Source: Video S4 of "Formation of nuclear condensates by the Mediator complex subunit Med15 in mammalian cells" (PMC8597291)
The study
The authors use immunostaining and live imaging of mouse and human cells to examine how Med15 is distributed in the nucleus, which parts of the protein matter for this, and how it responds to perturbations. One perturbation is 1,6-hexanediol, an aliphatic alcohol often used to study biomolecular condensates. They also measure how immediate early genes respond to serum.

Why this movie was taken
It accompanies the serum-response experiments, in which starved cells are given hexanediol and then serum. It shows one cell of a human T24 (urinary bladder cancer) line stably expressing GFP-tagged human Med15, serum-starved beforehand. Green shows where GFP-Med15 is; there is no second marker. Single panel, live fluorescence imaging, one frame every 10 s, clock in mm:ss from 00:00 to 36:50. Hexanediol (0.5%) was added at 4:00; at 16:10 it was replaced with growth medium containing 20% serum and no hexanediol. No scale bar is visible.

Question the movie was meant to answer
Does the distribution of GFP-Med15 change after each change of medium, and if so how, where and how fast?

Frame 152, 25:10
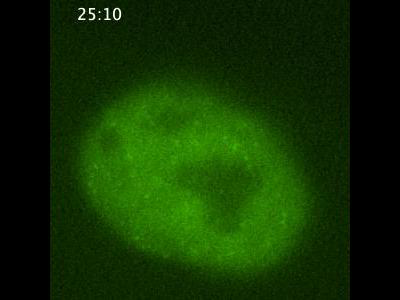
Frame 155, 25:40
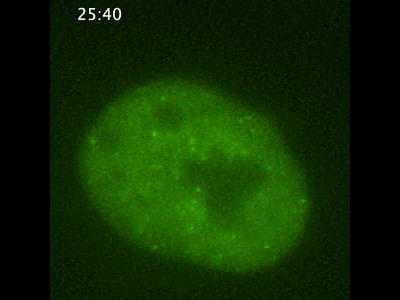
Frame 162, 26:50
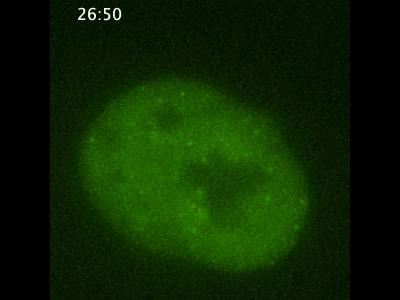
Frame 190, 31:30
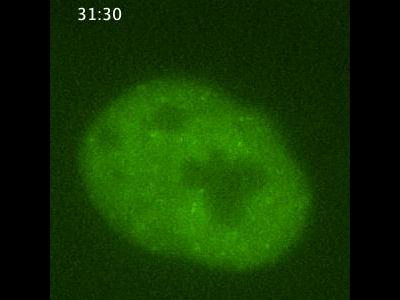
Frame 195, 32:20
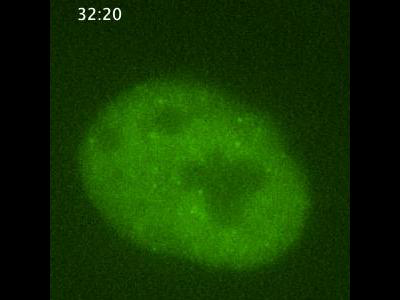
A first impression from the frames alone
Med15 returns to many of the same nuclear sites after hexanediol, as if the sites are remembered. Seen: by my earlier count, 15 of 36 pre-drug sites are occupied again at 27:00 to 30:20, against about two expected by chance, and some are visible during the drug. Established: activators bound to DNA can recruit Mediator, so a chromatin scaffold could outlast the weak contacts that hexanediol loosens. Inference: cluster position would be set by a hexanediol-resistant seed while cluster content is labile. A tether to chromatin is not shown.

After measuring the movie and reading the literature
Med15 spots keep their places through hexanediol
In two of two filmed cells many Med15 spots occupy the same nuclear positions before and after hexanediol, but the sudden late 'return' in this movie comes in two one-frame jumps best explained by refocusing, so a memory of emptied sites is not shown.

What cannot be shown comes first. The memory claim needs foci that disappear completely and then re-form in place. Only two or three sites per movie qualify as lost, and 0 of 2-3 return here, 0-1 of 1-2 in Video S1. The claim also needs drug dimming to be separable from defocus, and in this movie it is not: blurring the starved frames to match nucleolar-rim sharpness gives the same spot contrast as the drug frames (0.08, 0.30, 0.23), and undrugged frames 17-24 already fall to 0.33.

The observation itself holds. After registering the nucleus without using its puncta, the starved pattern and that at 27:00-30:20 correlate at 0.52 with the peak at zero shift (displaced patterns: SD 0.04). Fifteen of 22 starved-state foci have a late partner within 4 px, against 0.5 to 2.4 for random positions that preserve edge distance, nucleolar border or texture. The reader's own refutation test is passed. Video S1, with hexanediol but no serum switch, matches 15 of 37 at its end against 2.3 by chance. That is two of two hexanediol cells.

The timing is misleading. Washout is at 16:10, but the starved-state sites stay dim until 25:10, then jump at frames 153 and 162. At the second jump the foci seen earlier after washout fade. Raw frame-to-frame correlation, with no registration, halves at exactly these two transitions, and edge sharpness rises. Inference: the plane was shifted by the medium change and later brought back. The return is not re-assembly kinetics.

Why positions match is best judged in Video S1. There 17 of 37 foci are still detected early in drug, and site contrast is 0.40 within three frames of the single blurred frame. The foci were not all erased. Against a simple dim-and-refill story, contrast at those sites does not recover after washout (0.17-0.28). In the main movie a brief complete loss at 4:00-5:10 remains possible.

Keeping position is ordinary for these foci: 43 of 79 (15 min) and 55 of 113 (18 min) do so in two undrugged cells, though S2 falls to 20 of 79 at 23 min, while molecules exchange within about 10 s.

The paper reports dimming and recovery, and no position analysis was found in the passages and figures viewed. The nearest opened paper describes Pol II clusters that are partly hexanediol-resistant and positionally stable (PMC8474054). What is left as new is a same-cell position match for Med15 in two cells. Mechanism, including any chromatin tether, is untested; z-stacks and a chromatin label would decide it.

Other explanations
1) True site memory (complete loss, then re-nucleation in place). FOR: main frames 25-36 are near zero and 4/9 intermediate sites return (chance 0.8); in S1 1/2 lost sites is matched at 221-244 (P=0.055), and 2/5 intermediate in the other split (P=0.056). AGAINST: lost sites 0/3 or 0/2 in main and 0 at the other S1 windows; S1 has no empty phase; blur alone predicts the main near-zero values. About 0.15; underpowered rather than excluded.
2) Dimming in drug is all defocus, with little dissolution. FOR: rim-matched blur reproduces main 0.08/0.30/0.23 and most S1 values. AGAINST: nucleolar contrast in S1 is unchanged in drug (0.32-0.34 versus 0.33), predicting much less loss; the authors report the effect in several cells. Cannot be apportioned here; it would weaken 'memory' further.
3) Chance or edge/nucleolar preference: rejected.
4) Camera pattern, splicing: rejected.
5) Registration artefact creating the steps: my first trace did have a block boundary at 152/153; rejected by boundary-free and registration-free tests.
6) Nucleoplasmic texture or nucleolar holes: contribute to r, not to matched spot counts.
7) Hexanediol-immobilised chromatin: reported at 2.5% and above, untested at 0.5%.

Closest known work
Nearest opened: PMC8474054 (passages). Pol II Ser5P clusters in zebrafish are only partially destabilised by 3% hexanediol, form stable patterns over 10 min, and are modelled as surface condensation on regulatory chromatin. Same: partial resistance, long-lived positions. Differs: Pol II, fixed cells for the drug, no same-cell washout. Left as new: same-cell position match of Med15 foci before and after 0.5% hexanediol, in 2 cells.
PMC8597291 (source, opened): same movies; dimming and recovery, no position analysis found.
PMC10366532 (opened, passages): PRC1 occupancy reduced, not abolished, by 2% hexanediol and recovering at its targets; ChIP and FISH, not live foci.
PMC7898662 (opened, passages): chromatin immobilised by hexanediol, reversible at 2.5%.
PMC6543815 (Mediator and Pol II clusters): not available, not read.
Eight searches showed no paper following single Mediator foci through washout.

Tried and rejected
Chance, edge, local and texture nulls: rejected. Camera pattern and duplicates: rejected. Serum as needed for the match: S1 had plain growth medium and shows it. Late brightening as re-assembly kinetics: rejected. Step as a registration-block artefact: rejected. Quantifying drug dimming as 20-37% of a focus: withdrawn, because blur and a pre-drug control give the same fall. Return of fully lost sites: underpowered, 0/2-0/3 in main, 0-1 of 1-2 in S1. Reader's 36 sites: not reproduced at a 4-SD threshold.

